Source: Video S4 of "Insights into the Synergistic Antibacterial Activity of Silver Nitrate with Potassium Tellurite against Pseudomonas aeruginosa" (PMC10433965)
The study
The authors treat the bacterium Pseudomonas aeruginosa with silver nitrate, potassium tellurite, both together, or common antibiotics, and study how these agents act. They also expose the nematode Caenorhabditis elegans to the same agents to check for effects on an animal host.

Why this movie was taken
It is the gentamicin (antibiotic comparator) group of the worm test; companion movies show silver, tellurite, the two combined, and a buffer control. Four to six synchronized L2 larvae were moved to agar plates containing the agent at 10 times the bacterial MIC (gentamicin, 12.5 µM), with E. coli as food, and followed for 5 days. The view is a single round microscope field in transmitted light, with no fluorescent marker. The first frame is labelled "Gen Day 1"; the movie may join clips from several days, but this is not stated. Worm strain, magnification, scale and frame interval are not given.

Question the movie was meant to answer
How do the number, movement, body size and reproduction of worms on gentamicin plates appear over the days of exposure?

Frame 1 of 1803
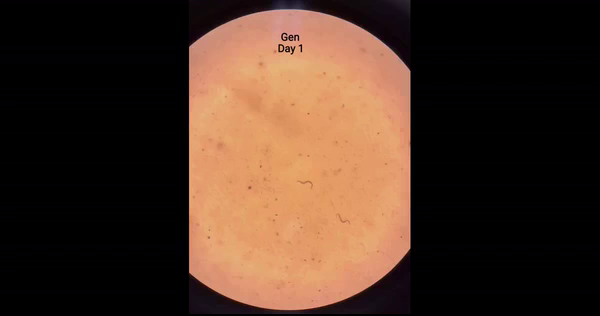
The animals here are young *C. elegans* larvae, moved as synchronized L2s onto agar with E. coli food and gentamicin. A larva feeds by pumping bacteria through its pharynx, and it crawls by alternately contracting dorsal and ventral body-wall muscle, so that bends travel along the body and push against the agar. In well-fed worms at about 20 °C, L2s are known to molt through L3 and L4 and become egg-laying adults within roughly two days, so five days is enough to test growth, movement and fertility together. Gentamicin binds the bacterial 30S ribosome and largely spares the animal's cytosolic ribosomes. Harm to the worm could still come through its bacteria-like mitochondrial ribosomes, or indirectly if the drug thins the food lawn.

On Day 1, two small, slender larvae lie in the field, each holding a smooth S-shaped body wave. That posture suggests working muscle tone and neural patterning, since dead worms often lie straight, but a single frame cannot show crawling. Four to six worms were plated, so the others are probably outside the view rather than lost. No large adults or clear progeny are present, as expected at this age; the scattered specks cannot be identified as eggs.

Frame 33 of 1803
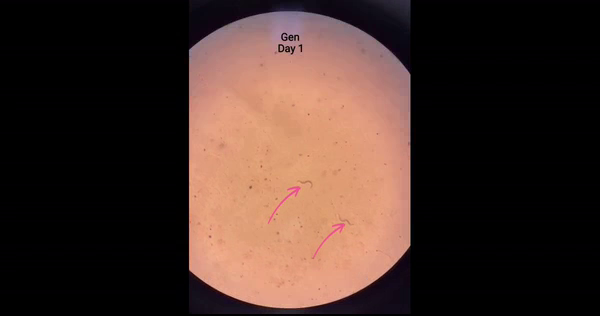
At least one larva on gentamicin is alive and able to crawl. The larva nearer the field edge slides a fraction of its body length along the line of its own S-bend, while the surrounding specks shift much less. A faint line remains where its rear had been, probably the groove its body pressed into the lawn or agar. Following its own track is what crawling produces when bends pass along the body and push sideways against the surface, so its motor neurons and body-wall muscle are probably working in coordination.

The more central larva keeps nearly the same curve and place. This does not show paralysis: in other studies, well-fed worms often pause or dwell on food, and this interval is probably only about a second if playback is near real time. The authors' arrows single out just these two animals. Neither has visibly grown, as expected over so short a time.

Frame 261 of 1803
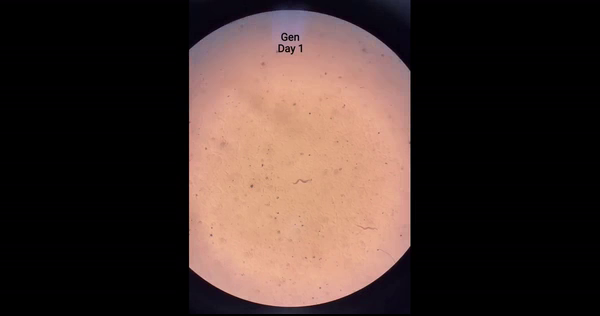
Both larvae are now clearly motile, so gentamicin has not paralysed either one on Day 1. The larva nearer the field edge keeps crawling the same way without a visible reversal and covers slightly more than its own length, as its bends become shallower. Such sustained progress fits repeated waves of alternating dorsal and ventral muscle contraction, driven by cholinergic excitation on one side and GABA-mediated relaxation on the other.

The central larva, which had seemed still, gradually unbends its hooked end and forms a shallow W, while its body slides only a fraction of its length. It is therefore bending actively but travelling little, probably a slow feeding or dwelling state, though a mild drug effect cannot be excluded without the buffer control. At high doses, aminoglycosides can weaken neuromuscular transmission in vertebrates; no complete block of that kind appears here. Neither animal visibly grows, as expected within one short clip.

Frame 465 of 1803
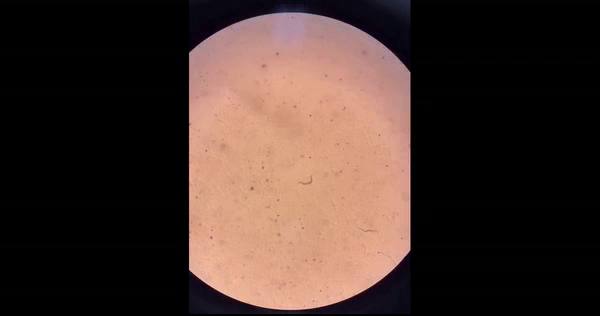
The two larvae have largely swapped roles: the edge larva, which had been crawling steadily, nearly stops, while the central one makes a short advance. Measured against the specks around it, the central larva slides about a quarter of its length toward the end that turns up, and its shallow W becomes a deep hook. Most of this happens early in the interval, and then it holds the hook with little change. Body-wall muscle on the inside of that bend is probably contracted while the opposite side is relaxed. I cannot tell head from tail, so this may be a forward turn or a brief reversal.

The edge larva makes only slight adjustments of its bends. Since it crawled well moments earlier, a behavioural pause is likelier than sudden drug paralysis. In other work, fed worms switch between roaming and dwelling, with serotonin favouring dwelling and PDF neuropeptides favouring roaming. Neither larva visibly grows, and no progeny can be identified.

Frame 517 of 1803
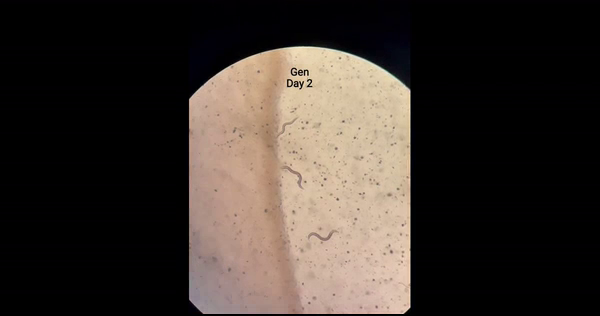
The movie now cuts to Day 2, and the animals on gentamicin appear to have grown. Three worms are in view, thicker and up to nearly twice as long as the Day 1 larvae. If the magnification is unchanged, this fits feeding and growth toward L3 or L4, with hypodermal cells making a new, larger cuticle at each molt. I cannot confirm the stage, because no vulva or eggs can be resolved, and identity across the cut is unknown.

The lowest worm is moving: its hooked end opens as its body slides a small fraction of its length toward the opposite end, so its body-wall muscles still propagate bends. The upper worm creeps by roughly a tenth of its length toward the boundary as its lower bend flattens, and the middle one barely changes, which over so short a time probably means dwelling. Two of the worms lie against a boundary, possibly the edge of the E. coli lawn. In other work, worms often gather where a lawn is thickest, but three animals cannot establish such a preference.

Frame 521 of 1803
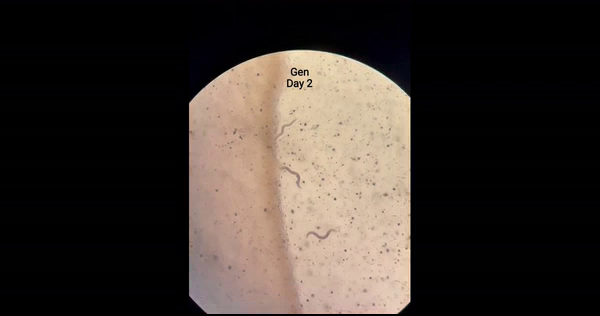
The three worms on gentamicin show no resolvable change in posture or travel over these four frames. Each keeps its bends and its place relative to nearby specks; the whole view shifts and shrinks slightly, so this displacement is not crawling. The lowest worm, which had just been sliding, now holds its shallow wave.

This interval is probably only a fraction of a second. A crawling worm on agar typically needs a second or more to pass one full bend along its body, so stillness here says nothing about paralysis or drug harm. The retained curves are compatible with normal muscle tone, but do not prove it. The small change in view scale is also a reminder that the Day 2 growth estimate depends on comparable magnification, although the larger difference from Day 1 still makes growth the likeliest reading. No eggs or progeny can be identified.

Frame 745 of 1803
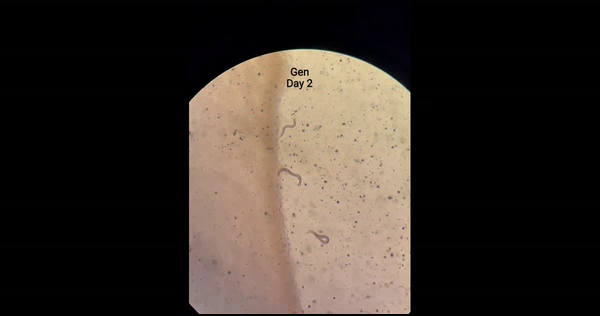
The lowest worm on gentamicin makes an omega turn on Day 2, a sharp reorientation that needs strong, well-timed body-wall contraction. It keeps a shallow wave for roughly the first half of the interval, then backs up by about a quarter of its length. The end farther from the boundary next curls tightly, meets the body and slides along it. That end comes out past the opposite end, which is drawn in, and now points toward the boundary ahead of a closed loop. A reversal, a deep head bend, the head sliding along the body and resumed forward travel are the known steps of this turn (PMC3614513), so the curling end is very probably the head, although these turns more often follow longer reversals. RIV and SMD head motor neurons are implicated in starting the bend, which is normally ventral.

The upper boundary worm curls its free end and the middle one arches its boundary end. Both slide only slightly, which supports dwelling over paralysis. No growth or identifiable progeny appears within this clip.

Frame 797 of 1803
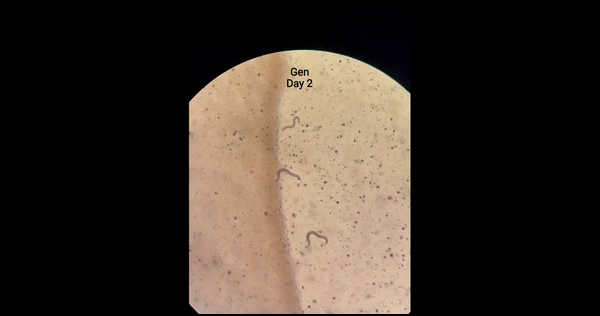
The lowest worm completes its omega turn on gentamicin and crawls off on a new heading. The end that had curled and slid past the tail leads, bending into a fresh hook toward the boundary, while the rest of the body draws out of the loop along much the same curve. The tail is the last part still rounding the bend. The head came out first and each segment follows the one ahead, so this is forward crawling, in which B-type motor neurons pass bends from head to tail. The worm had been edging away from the boundary before it turned and now faces it, so the turn has nearly reversed its course. A bend that travels along the body and then releases also argues against a locked contraction. No stimulus can be seen, so I cannot say what set off the turn.

The upper worm slides roughly a quarter of its length away from the boundary and the middle one slightly toward it, each reshaping an end. All three are therefore active on Day 2, though travel is short.

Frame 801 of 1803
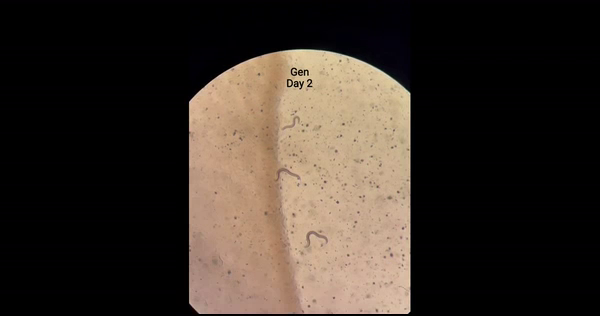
The three worms on gentamicin do not visibly crawl or change posture over these four frames. Each keeps its curve and its place among the nearby specks, and the lowest worm holds the bent shape it took as it left its omega turn, with its tail still behind the last bend. The slight differences at the body ends are too small to count as bending, and the shading change beyond the boundary is probably lighting, not lawn growth or clearing.

At ordinary playback speed this is a fraction of a second, too short for a crawling worm to pass a full bend along its body. The pause therefore does not weaken the evidence from moments ago that all three can move. Growth and egg laying take hours, so this interval cannot inform on either, and no progeny can be identified.

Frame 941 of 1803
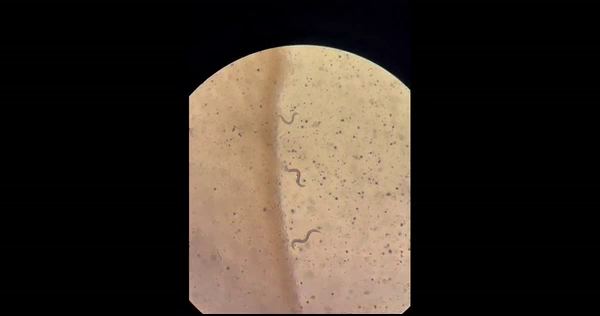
All three worms on gentamicin are now travelling, which strengthens the case that their Day 2 quietness was dwelling and not paralysis. The lowest worm keeps going the way it left its omega turn, head first, covering roughly a third to half of its length toward the boundary. It then bends its leading tip as it arrives. A forward run on a new heading, ending in a probing head, is what such a turn normally leads into.

The middle worm first holds its arch, then its free end bends and leads while the other end draws off the boundary along the body's curve. The upper worm curls its boundary end and, mostly late on, slides it to the boundary. Both now move opposite to their earlier slides, so they probably can switch between the B-type (forward) and A-type (backward) motor programs. If the boundary is a lawn edge, the lowest worm's bend may be an edge response, but the worms show no shared direction.

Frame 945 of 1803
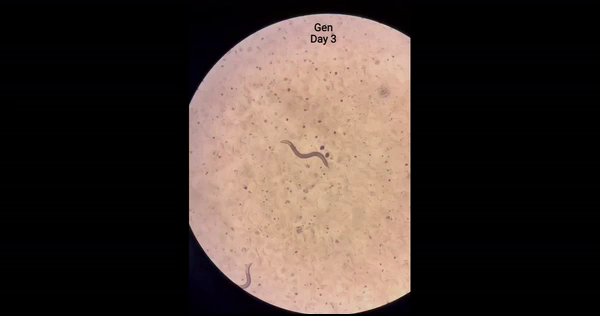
The movie cuts to Day 3, and the central worm on gentamicin appears to have kept growing. Its body is clearly thicker and roughly one and a half times as long as the Day 2 worms. The round field edge has nearly the same curvature in both clips, so a digital zoom is unlikely to explain this, though a change of objective could. Such growth fits continued feeding and molting toward L4 or young adulthood, probably with an enlarging gut and gonad thickening the body, but no vulva or internal eggs can be resolved.

Faint curved lines now mark the surface, probably grooves left by crawling, which suggests earlier activity. Two dark ovals beside the worm are about the size expected for eggs, but similar dark specks occur elsewhere, so I cannot call them progeny. A second worm is cut off by the field edge. Seeing two instead of three does not show death, since the view has moved, and movement cannot be judged across the cut.

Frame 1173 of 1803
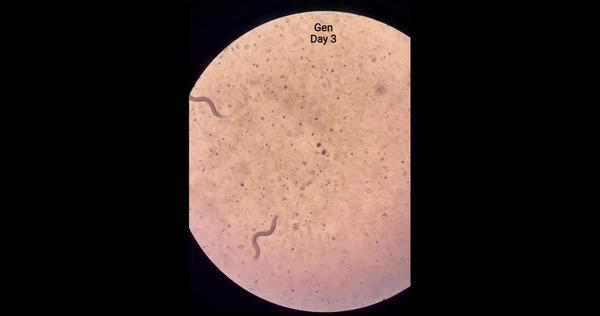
Both worms crawl well on Day 3 of gentamicin, the strongest evidence so far that the drug has not stopped locomotion. The central worm runs steadily away from the two dark ovals, covering nearly two body lengths without a visible reversal and reaching the field edge. Its trailing end is pale and finely tapered, as a hermaphrodite's tail is, so this is probably forward crawling: B-type motor neurons pass bends from head to tail, each segment following the one ahead. If playback is near real time, about 30 frames per second, its speed is within the range expected of healthy worms, and its behaviour resembles roaming.

The second worm crawls fully into view, advancing about one body length as its leading tip swings from side to side, then nearly stops. It is about as large as the first, so growth was not limited to one animal. The ovals stay put and unchanged, which leaves eggs or debris possible.

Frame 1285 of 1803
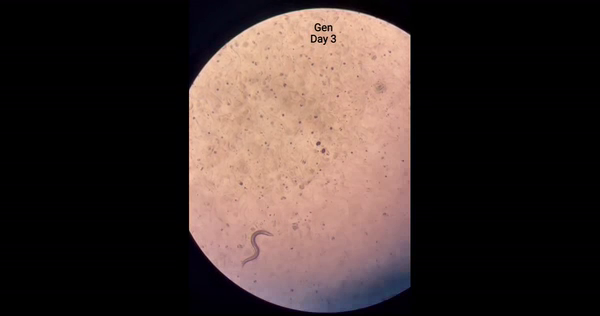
Both worms on gentamicin still control their movement on Day 3, one in a sustained run and the other in a brief shift. The first worm keeps crawling the same way, its pale tapered tail following the body's bends until it leaves the field. Its run without a visible reversal supports the forward-crawling reading, and its absence now is departure, not death.

The second worm nearly rests at first. It then slides roughly a quarter of its length along its own track toward the nearer field edge, the inner end withdrawing into a hook as the outer end extends, and holds that pose with little further change. If the inner end, which probably led its entry, is the head, this is a short reversal, driven in other work by AVA command neurons and A-type motor neurons. Head identity remains uncertain.

The dark ovals neither move nor hatch, so reproduction is still unresolved; the spreading shade is probably lighting, not a lawn change.

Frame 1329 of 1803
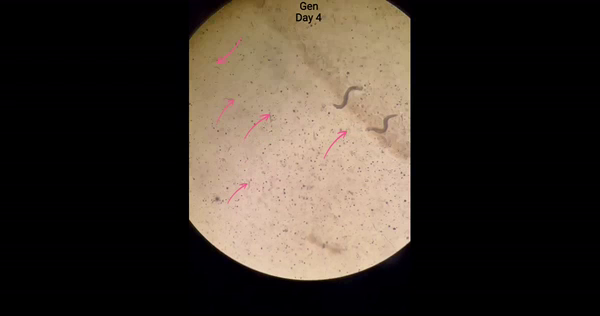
The Day 4 clip gives the first good sign that worms on gentamicin have reproduced. Besides two large, dark worms, the authors' arrows mark five tiny, slender objects roughly a quarter of their length, about right for L1 larvae beside adults. If all five are worms, the seven animals exceed the four to six plated, so stunted founders cannot explain them all. Hatching would mean the founders' germlines made eggs and sperm, fertilized them, and laid embryos that completed development, which typically takes under a day at 20 °C. The small objects are poorly resolved and their movement is not yet shown.

The large worms look opaque, as egg-filled adults with granule-rich intestines can, but focus also matters. They look about a quarter shorter than the Day 3 worms, yet the magnification may differ, so this does not show shrinkage.

Before the cut, the remaining Day 3 worm curled its inner tip slightly without travelling, a pause with active bending.

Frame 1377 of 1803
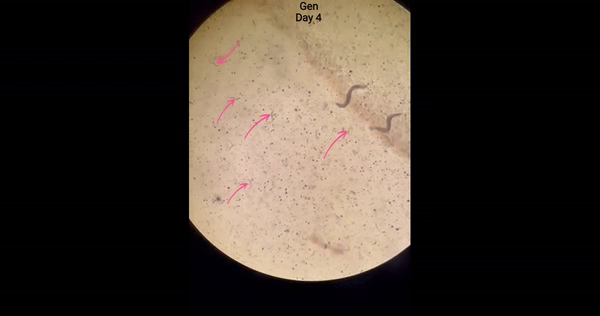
At least one of the tiny animals crawls, which strengthens the case that worms on gentamicin have produced living offspring. The arrowed larva on the side away from the adults slides about half its length toward them and past its arrow tip, its body changing from nearly straight to a shallow wave, while nearby specks shift far less. The larva nearest the field edge also reshapes and shifts slightly the opposite way, so drift of the view cannot explain both. If these are new L1s, their embryonic motor neurons and muscle already work together; in other studies, L1s crawl before most ventral-cord motor neurons are born, using a small set of embryonic cells. The other three marked objects do not clearly travel, so a brood of five remains unproven.

The two large worms keep their curves and move only with the view, probably dwelling during this second or two. No egg laying or hatching is visible, so offspring are inferred from small, motile bodies.

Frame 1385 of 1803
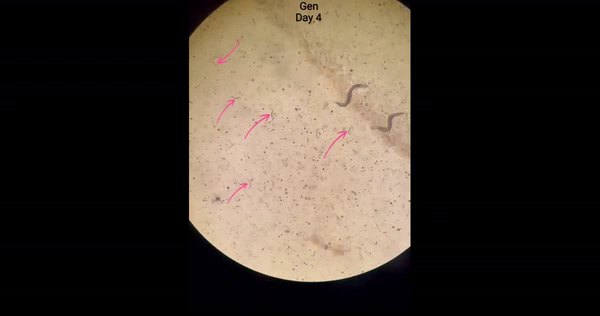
The worms on gentamicin make no clear movement in this fraction of a second, but slightly sharper focus strengthens the case for several offspring. The arrowed bodies near the middle of the group now show as thin, curved outlines, as L1 larvae would, while keeping their places among the specks. Similar faint curved shapes lie unmarked nearby, so the arrows may not mark every larva; debris or short surface marks could look the same, and I cannot count a brood from shape alone.

The two large worms hold their S-bends along the boundary and shift only with the view. Because they are opaque, I cannot see eggs inside them or tell which worm produced the young. If the small bodies are L1s, egg laying and hatching happened before this clip, since embryos need many hours to develop. The stillness is too brief to suggest paralysis of adults or larvae.

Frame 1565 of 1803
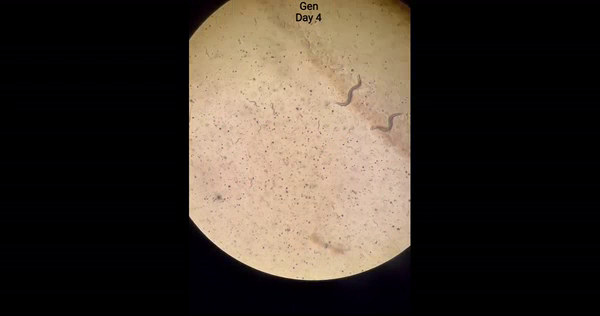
Several offspring on the gentamicin plate are now clearly alive and crawling. One marked larva undulates steadily toward the adults, covering about one and a half of its own lengths. The larva nearest the field edge goes the other way, turning as it moves and then slowing. Another straightens and slides a fraction of its length, and at least one unmarked, similarly sized body creeps while nearby specks hold position. Such separate paths cannot come from drift, so at least four small bodies are motile, and the arrows do not mark every larva. Their small size fits recent hatching, so embryogenesis was probably completed in the drug's presence.

Both adults slide along their own tracks. Early on, the upper adult slips about a tenth of its length toward the larvae's side, rests, then returns as its end beyond the boundary swings sharply. The lower adult's larvae-side end draws in at about the same time and later extends again, a smaller shift. These small there-and-back moves fit brief forward and backward bouts during dwelling; plate vibration is also known to make worms back up (PMC3750945). Egg laying is not visible.

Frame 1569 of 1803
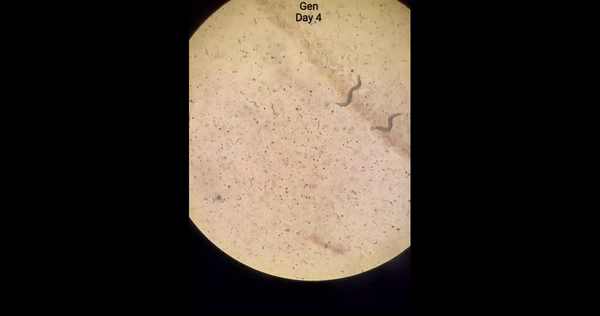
Neither the adults nor the small offspring on gentamicin visibly crawl or bend over these four frames. Both adults keep their S-bends across the boundary, and the larvae that had just been moving hold their curves and places among the specks. The brightening is probably camera exposure, not a change in the lawn. This is a fraction of a second, so the pause does not weaken the evidence that both generations can move.

The adults' ends can be compared here. The upper worm's end beyond the boundary, which swung earlier, looks blunt and pale, while its opposite end tapers finely. That supports my reading of a head movement, since a hermaphrodite's tail is the finer end and the pharynx region lacks the dark gut granules. By the same reasoning, the lower worm's head probably lies on the larvae's side, so the adults seem to face opposite ways. No eggs can be identified inside them.

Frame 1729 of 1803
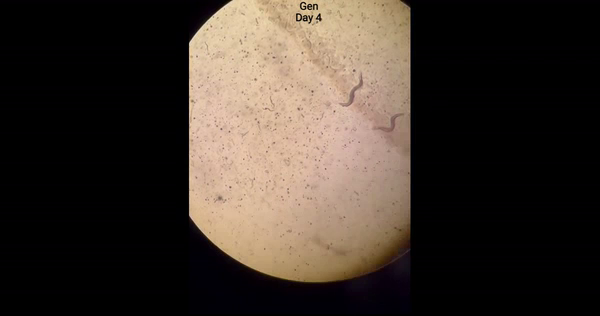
The offspring on gentamicin are still crawling and the adults are still dwelling, so the two generations differ in activity but neither looks paralysed. The larva that had been heading toward the adults continues steadily, covering a little more than its own length until its leading tip reaches the lower end of a neighbour of similar size. That neighbour slides roughly half its length, drawing its lower end away, and another small larva nearer the adults advances by about a length. Such sustained travel fits rhythmic body-wall muscle activity driven by a working ventral-cord circuit. In other work, nose touch triggers reversal through sensory neurons such as ASH. I see no reversal here, and contact itself is not resolved.

The upper adult creeps forward by about a tenth of its length, its probable head bending from side to side, then slips part of the way back. The lower adult's larvae-side end draws in slightly and extends again. These are short forward and backward bouts within dwelling. Spreading shade and glare hide specks and blur the adults' ends, so their fading does not show lawn clearing. No egg laying is visible.

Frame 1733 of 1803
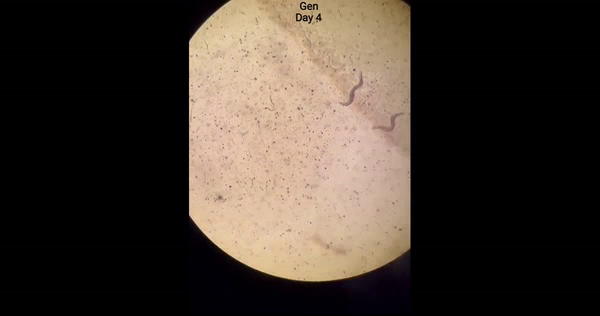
Neither generation on gentamicin visibly crawls or bends over these four frames. Both adults keep their S-bends across the boundary, and the two small larvae lying close together hold the same curves among unchanged specks, so I cannot yet say whether the travelling larva pauses, turns or backs away from its neighbour. At ordinary playback speed this is a fraction of a second, too short to pass a full body bend, so it does not weaken the evidence that adults and offspring can move.

The shade lifting near the field edge is lighting, not lawn clearing. It leaves a blurred, gently curved shape easier to see there, about as long as the adults. This could be a third large worm below the focal plane, since *C. elegans* can burrow into agar, but a smear or surface mark is equally possible. It does not move, so I would not count it as an animal.

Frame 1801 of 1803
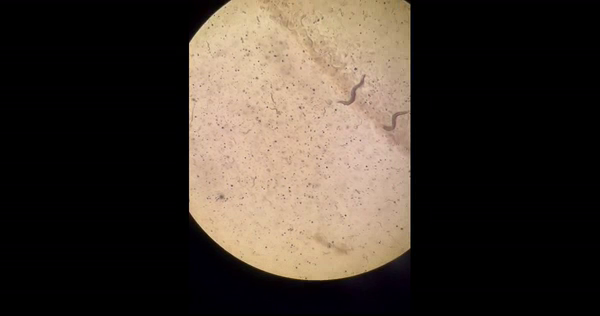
Both adults on gentamicin end the clip by sliding about a tenth of their length, again at nearly the same time and in opposite directions, so their quiet spell was dwelling rather than paralysis. The upper adult slips toward its tapered tail. The lower adult draws in its larvae-side end, which looked blunt and head-like a moment earlier, while its finely tapered end extends toward the field edge. Both are therefore probably backing up, using AVA command neurons and A-type motor neurons. The timing could be chance or a shared trigger such as plate vibration, which is known to make worms back up (PMC3750945).

The travelling larva keeps its direction. It slides on by about a third to half of its length past the neighbour's lower end, with no visible reversal, and its tail clears the speck it had covered. The neighbour barely moves. The blurred shape stays still with an irregular, lobed outline, so a smear is likelier than a third adult.

Through Day 4, these clips show moving adults and probable crawling offspring; no Day 5 clip has appeared, and brood size or milder harm would need counts.

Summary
*C. elegans* grows by feeding on bacteria and molting, and crawls by passing alternating dorsal and ventral muscle contractions along its body. On gentamicin, both systems appeared to keep working. On Day 1 (frames 1–465), two slender larvae each alternated between crawling and near-stillness. On Day 2 (517–941), three larger worms mostly dwelled, but one backed up briefly, made a complete omega turn with its head sliding past its tail (within 521–745), and crawled off head first on a new heading (797–941). All three were travelling by 941. On Day 3 (945–1285), two still larger worms crawled well, one covering nearly two body lengths by 1173. On Day 4 (1329–1801), two dark, probably adult worms lay across a boundary, sliding back and forth by a tenth to a fifth of their length, while several tiny animals, probably L1 offspring, crawled separately (clearest by 1565). If so, the founders had probably matured, made gametes and laid embryos that hatched, though none of these steps was seen. Clips from different days may show different individuals.

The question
The movie answers partly. Movement is clearest: animals crawl or slide on every day shown (frames 261, 941, 1173, 1565, 1801), and the Day 2 omega turn shows that reversal, deep bending and forward crawling can be strung together. Body size apparently rises from Day 1 to Day 3 (1, 521, 945). Day 4 adults look about a quarter shorter, but worms in the companion buffer movie also look shorter on Day 4 than on Day 3, so a change of magnification is likelier than shrinkage. Reproduction is probable by Day 4: the authors' arrows mark five tiny bodies (1329), and about seven small bodies move during the clip, some unmarked, while one marked object never moves. The buffer movie also shows tiny bodies on Day 4. Large worms in view number two, three, two and two, but the field covers only part of the plate, so survival cannot be counted. No Day 5 clip appears, and judging milder harm needs counts against the control.

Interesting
1. Probable L1s appear by Day 4 on gentamicin, as in the companion buffer movie. Gentamicin may therefore cause little developmental delay, even though mitochondrial ribosomes resemble bacterial ones. Moderately sure, but one field per day cannot reveal a delay of hours or a smaller brood. Test: time adulthood, first eggs and brood size against buffer, and measure mitochondrial translation and respiration.

2. Some large worms rest at a boundary on Days 2 and 4 (521, 1385), while most small animals lie away from it, although at least one crawls toward it. If this is a lawn edge, it could reflect oxygen or food preference, or where eggs were laid. Low confidence, with so few animals. Test: image whole plates with a labelled lawn, comparing gentamicin-sensitive and gentamicin-resistant E. coli.

3. The two Day 4 adults, facing opposite ways, probably back up and advance at similar times (within 1385–1565 and 1733–1801), while the larvae crawl on. This could be chance, or a shared stimulus such as plate vibration, which is known to make worms back up briefly (PMC3750945). The paired movements are clear; their cause is not. In the buffer movie an adult travels farther on Day 4, so mild weakness on gentamicin is not excluded. Test: record with the plate isolated from vibration, then deliver taps, and track many worms per day with controls.

